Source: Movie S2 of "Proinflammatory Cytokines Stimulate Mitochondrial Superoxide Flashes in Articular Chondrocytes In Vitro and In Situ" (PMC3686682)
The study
The authors isolate cartilage cells (chondrocytes) or cartilage explants from wild-type mice or transgenic mice carrying a fluorescent superoxide sensor in their mitochondria. They image mitochondrial shape, distribution and superoxide signals, at rest and with the proinflammatory cytokines IL-1β or TNF-α.

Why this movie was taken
It is part of the basic description of resting cultured cells; the text cites it for quiescent chondrocytes, with no cytokine mentioned. The cells are first-passage chondrocytes from hip and knee cartilage of 4-week-old mt-cpYFP mice. Green is mt-cpYFP, a sensor in the mitochondria that the authors use as a superoxide indicator: brighter under 488 nm excitation means more superoxide. The displayed channel is presumably 488 nm excitation (not stated for this file). Single panel, confocal, 50 frames at 1 frame per second (about 50 s), field 61 × 61 µm (about 0.14 µm per pixel). No clock or scale bar is visible. The red arrow was added by the authors to mark a site of interest.

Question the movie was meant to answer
How does the mitochondrial sensor signal behave over time in individual mitochondria of resting chondrocytes, and does mitochondrial appearance change?

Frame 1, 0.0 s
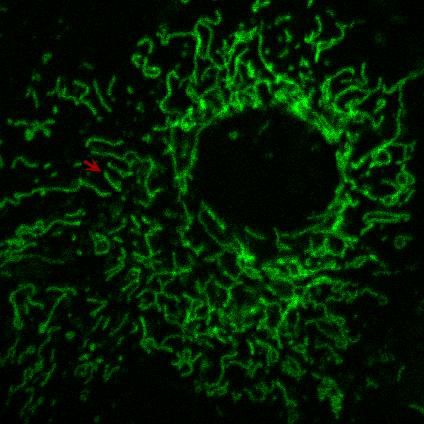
This cultured mouse chondrocyte carries mt-cpYFP in the mitochondrial matrix, so the sensor both outlines each mitochondrion and reports on its interior. Chondrocytes live in poorly oxygenated cartilage and rely heavily on glycolysis, yet their respiratory chain still pumps protons and leaks some electrons to oxygen, making superoxide. In other cells, single mitochondria give abrupt, seconds-long mt-cpYFP "flashes", often with a brief loss of membrane potential. The authors read these as superoxide bursts, but cpYFP is also pH-sensitive, so matrix alkalinization could contribute. Filming an unstimulated cell at one frame per second tests whether such events occur at rest, and whether mitochondrial shape changes with them.

At this moment the cell keeps an extensive, mostly tubular mitochondrial population crowded around the nucleus, which excludes the sensor and appears as an unlabelled oval. Farther out, the tubules separate into individual threads, short rods and a few rings, which suggests a balance of fusion and fission rather than wholesale fragmentation. The strongest signal hugs the nucleus, probably because mitochondria overlap there, so it need not mean more superoxide. No single mitochondrion stands out as flashing; the short rod beside the authors' arrow matches its neighbours and gives a baseline.

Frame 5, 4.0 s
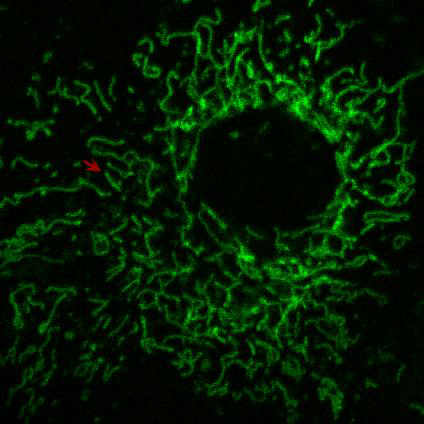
No mitochondrion in the chondrocyte flashes over these four seconds: none shows an abrupt, self-contained rise in mt-cpYFP signal, and the short rod beside the arrow stays close to its neighbours. The whole population dims together by about 9%, smoothly and fastest at the start, which fits photobleaching of the sensor better than a coordinated fall in superoxide or matrix pH, though one channel cannot exclude the latter. Flashes, if this cell makes them, are therefore intermittent events in single organelles rather than a continuous flicker of the whole population.

The network also keeps its architecture. Individual tubules, rings and the dense perinuclear clusters can be matched one to one, and I see no clear fission or fusion. Threads in the crowded region below the nucleus shift and bend only slightly, probably from thermal jostling and small tugs by the cytoskeleton. Such small movements can carry a tubule partly out of the optical section, so slight local brightness changes there should not be read as changes in superoxide.

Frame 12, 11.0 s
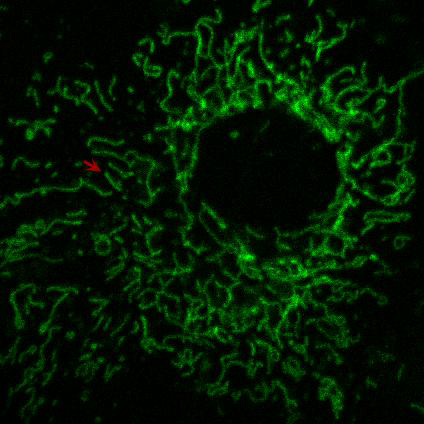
The resting chondrocyte still shows no mt-cpYFP flash after eleven seconds. The rod beside the arrow stays as dim as its neighbours, and the small brightness changes along the crowded upper nuclear rim come and go without any one mitochondrion rising and staying up. In other cells a flash typically lasts around ten seconds, so one-second sampling should not miss a typical event in this optical section. Flashes therefore seem infrequent here, though eleven seconds is too short to estimate a rate.

The mitochondria keep their tubules, loops and rings, with only slight bending and drift and no clear fission or fusion. This is probably because the crowded organelles are held by cytoskeletal and other contacts, while remodelling usually takes longer than a few seconds. A faint dot and short rod within the nuclear outline also persist; they are probably mitochondria lying above or below the nucleus, or in a fold of its envelope, rather than sensor inside it.

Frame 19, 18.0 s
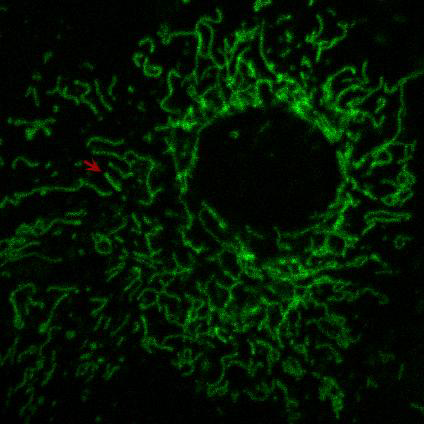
The rod beside the arrow has just begun an mt-cpYFP flash. It stays at its resting level until 17 s, then at 18 s stands about 23% above it after allowing for the shared slow dimming of the cell, a step several times larger than its frame-to-frame noise. The threads beside it do not rise. The matrix of one organelle has thus changed abruptly while the population around it stays quiet. In other cells such an onset reports a burst of superoxide, matrix alkalinization or both, commonly as the membrane potential drops; this single channel cannot tell which is at work here.

The rod keeps its place and outline as it brightens, so movement into the optical section is an unlikely cause. Elsewhere the tubules flex slightly without remodelling: the hooked tubule to the right of the nucleus and the long thread arching away from the nuclear edge keep their form and remain continuous. The perinuclear clusters, rings and long tubules also persist, so no general fragmentation or swelling accompanies the onset.

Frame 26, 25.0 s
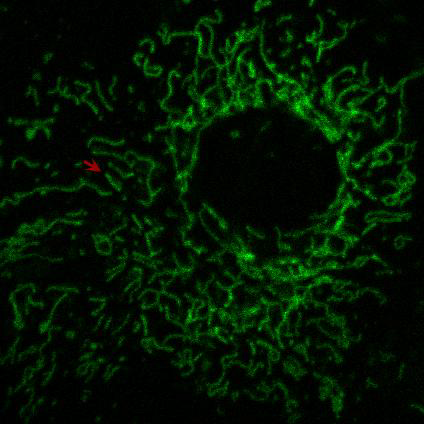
The rod beside the arrow completes a brief mt-cpYFP flash. Its signal peaks at 20 s, about 40% above its resting level once the cell's shared dimming is allowed for, falls halfway back by about 23 s and is nearly at baseline by 25 s. The fast rise, slower decay and roughly five-second width at half-height resemble flashes in mouse skeletal muscle, which peak in about 3 s, rise about 31% and last about 8 s [PMC4589561]. Both halves of the rod brighten equally while the threads beside it do not, so the event fills one matrix and does not spread to its neighbours. The rod stays about 3 µm long without swelling, which argues against a tilt or focus change.

The quick reversal shows that the organelle recovered rather than suffering lasting damage. The authors read such events as superoxide bursts, but a superoxide-insensitive pH probe detects flashes in HeLa cells as matrix alkalinization coupled to depolarization [PMC3981180], so a pH rise could explain some or all of this one. The rest of the chondrocyte's mitochondria show no comparable event, and the tubules and rings remain intact without clear fission or swelling.

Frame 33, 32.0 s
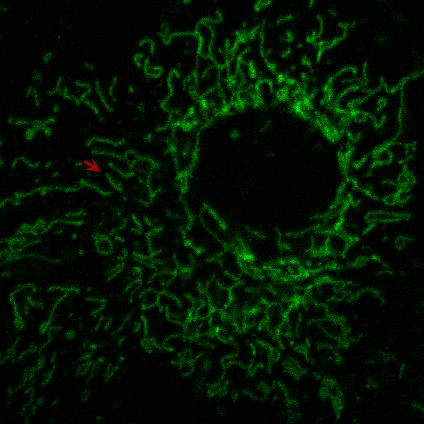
The arrowed mitochondrion has returned to rest after its flash. A small remainder, up to about a tenth above its earlier level, fades by roughly 29 s, and by 32 s the rod is again about as dim as the threads around it, with the same position and outline. The flash therefore left no lasting rise in its mt-cpYFP signal and no visible swelling or break, as expected if the matrix restored its superoxide balance or pH and the membrane recovered. No other mitochondrion in this optical section flashes in its wake, so I see no sign of spread.

Tubules, rings and perinuclear clusters can still be matched one to one, and the paired tubules beside the nucleus hold their spacing. The ring to the lower left of the nucleus looks slightly rounder, probably from flexing or a small tilt rather than swelling, since its rim stays thin and its centre open. Apart from the cell's continuing slow dimming, matrix conditions in the rest of the population appear steady; this does not show that superoxide is absent.

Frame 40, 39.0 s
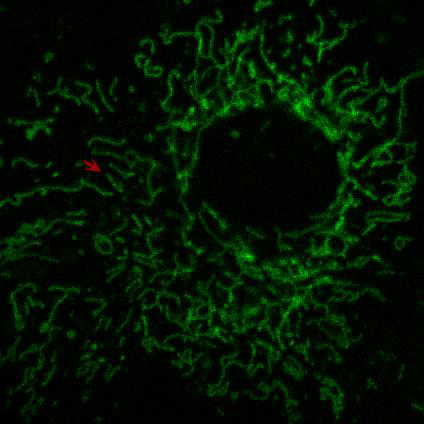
The resting chondrocyte makes no further mt-cpYFP flash over these seven seconds, and the rod beside the arrow stays at its resting level, so the flash that peaked at 20 s has not repeated. The whole population keeps dimming together, by about 5% since 32 s and to roughly two-thirds of its starting signal. Fine tubules stay equally sharp and all regions fade alike, so photobleaching explains this better than a focus shift or a coordinated fall in superoxide or matrix pH.

The ring to the lower left of the nucleus, which looked rounder at 32 s, is again slightly more oval and slanted. That reversal supports flexing or tilting rather than swelling. Fine tubules below the nucleus shift slightly, while the paired tubules at its edge and the long peripheral threads keep their form, with no clear fission or fusion. The cell therefore appears to hold mitochondrial shape steady on this timescale, though one optical section cannot exclude flashes elsewhere.

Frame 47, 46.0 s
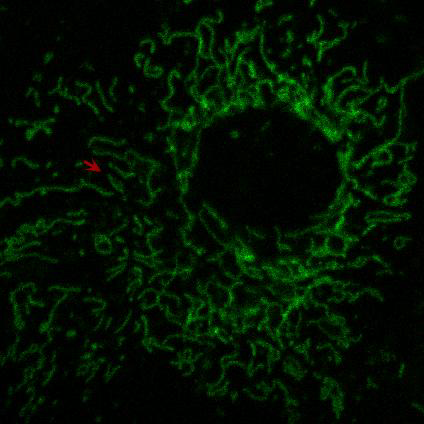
The chondrocyte makes no new flash over this interval: no mitochondrion shows an abrupt, confined mt-cpYFP rise, and the rod beside the arrow stays in place at its resting level. The event that peaked at 20 s therefore remains a single flash in 46 s within this section. Mouse embryonic fibroblasts flash at about 0.4 events per cell per 100 s [PMC5020656], so one event here is compatible with a sparse spontaneous rate, though one cell filmed this briefly cannot give a reliable figure for chondrocytes.

Mitochondrial shape is equally stable. The threads below the nucleus flex and shift slightly, opening or narrowing the gaps between them, while the rings, paired tubules and long peripheral threads persist without clear fission, fusion or swelling. Local bending thus continues without network remodelling, probably because the organelles remain tethered to the cytoskeleton and to one another.

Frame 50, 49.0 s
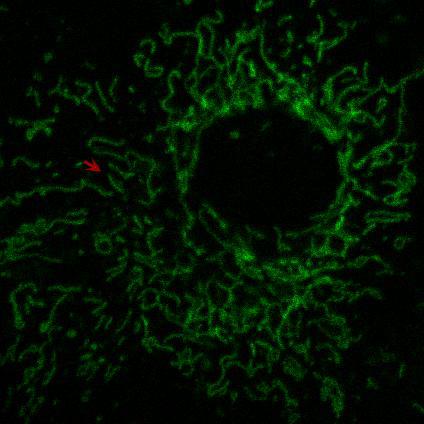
The resting chondrocyte ends the movie with an intact tubular network and no further flash. Over the last three seconds no mitochondrion brightens abruptly, and the rod beside the arrow stays dim and in place, about 20 s after its flash had faded. The organelle that underwent the event has thus kept its form and resting signal, so the flash looks like a reversible excursion of a working mitochondrion rather than a step toward its breakdown.

The fine threads below the nucleus keep flexing, while rings, paired tubules and long threads persist without clear fission, fusion or swelling. The whole population has dimmed together to about 62% of its starting signal, most likely from photobleaching. Over about 50 s, this cell therefore combines a quiet mitochondrial population with one brief, self-limited flash in a single organelle. One cell and one section cannot show how often resting chondrocytes flash, and one channel cannot separate superoxide from pH.

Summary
In this unstimulated chondrocyte, electron leak from the respiratory chain should make superoxide while matrix enzymes such as SOD2 remove it (known from other work). mt-cpYFP reports that matrix state, but it also responds to pH. From 0 to 49 s the cell kept a mostly tubular mitochondrial population, dense around the nucleus and looser toward the periphery, with short rods and rings. One mitochondrion, the rod about 3 µm long beside the authors' arrow, flashed once. Its signal jumped between 17 and 18 s, peaked at 20 s about 40% above rest (corrected for the cell's shared dimming), was halfway back by about 23 s and near rest by 25 s, with the last trace gone by about 29 s. The adjacent threads did not brighten and no other mitochondrion clearly flashed. Signal fell smoothly across the whole cell to about 62% by 49 s while fine tubules stayed sharp, which points to photobleaching rather than focus drift or falling superoxide. Fine tubules flexed, and one ring looked slightly rounder at 32 s and more oval at 39 s, but I saw no clear fission, fusion or swelling, including in the rod that flashed. The resting cell thus combines a quiet population and stable shape, probably helped by cytoskeletal tethering, with a brief, reversible event in one organelle.

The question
The movie answers this well for one cell and section. Individual sensor signals are flat apart from shared dimming and movement, except for a single flash at the arrow: a rise over about 3 s, a width of about 5 s at half-height, and full recovery. Its size and time course resemble flashes in mouse skeletal muscle (about 31%, about 8 s) [PMC4589561]. Mitochondrial appearance does not change: the same tubules, rings and perinuclear clusters are present throughout, with only bending and small shifts. One event in 50 s cannot give a flash rate, and one channel cannot separate superoxide from pH; work with a superoxide-insensitive probe in HeLa cells found flashes to be matrix alkalinization [PMC3981180].

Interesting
First, the flash stays within one rod although other threads lie about a micrometre away, and the outer edge of a fainter flap beside the rod's far end did not brighten. The rod's matrix is probably electrically and chemically separate from its neighbours, and the flap may be another mitochondrion overlapping it. I am confident of the confinement, less sure about the flap. A membrane-potential dye and a pH probe imaged together, plus local photoactivation of a matrix protein, would test this.

Second, ring-shaped mitochondria persist left and right of the nucleus throughout. They could be closed tubules, curled tubules or spheres cut in section. In other cells, respiratory inhibitors that raise reactive oxygen species turn tubules into donuts reversibly [PMC10997448], so culture in room oxygen might promote them. I am confident they persist, but unsure of the cause. Z-stacks, and counts in cells kept at low oxygen, would test this.

Third, a dot and a short rod stay inside the nuclear outline from 0 to 49 s. They are probably mitochondria above or below the nucleus, or in an envelope fold; I am moderately sure. A z-stack with nuclear-envelope and mitochondrial membrane labels would decide.

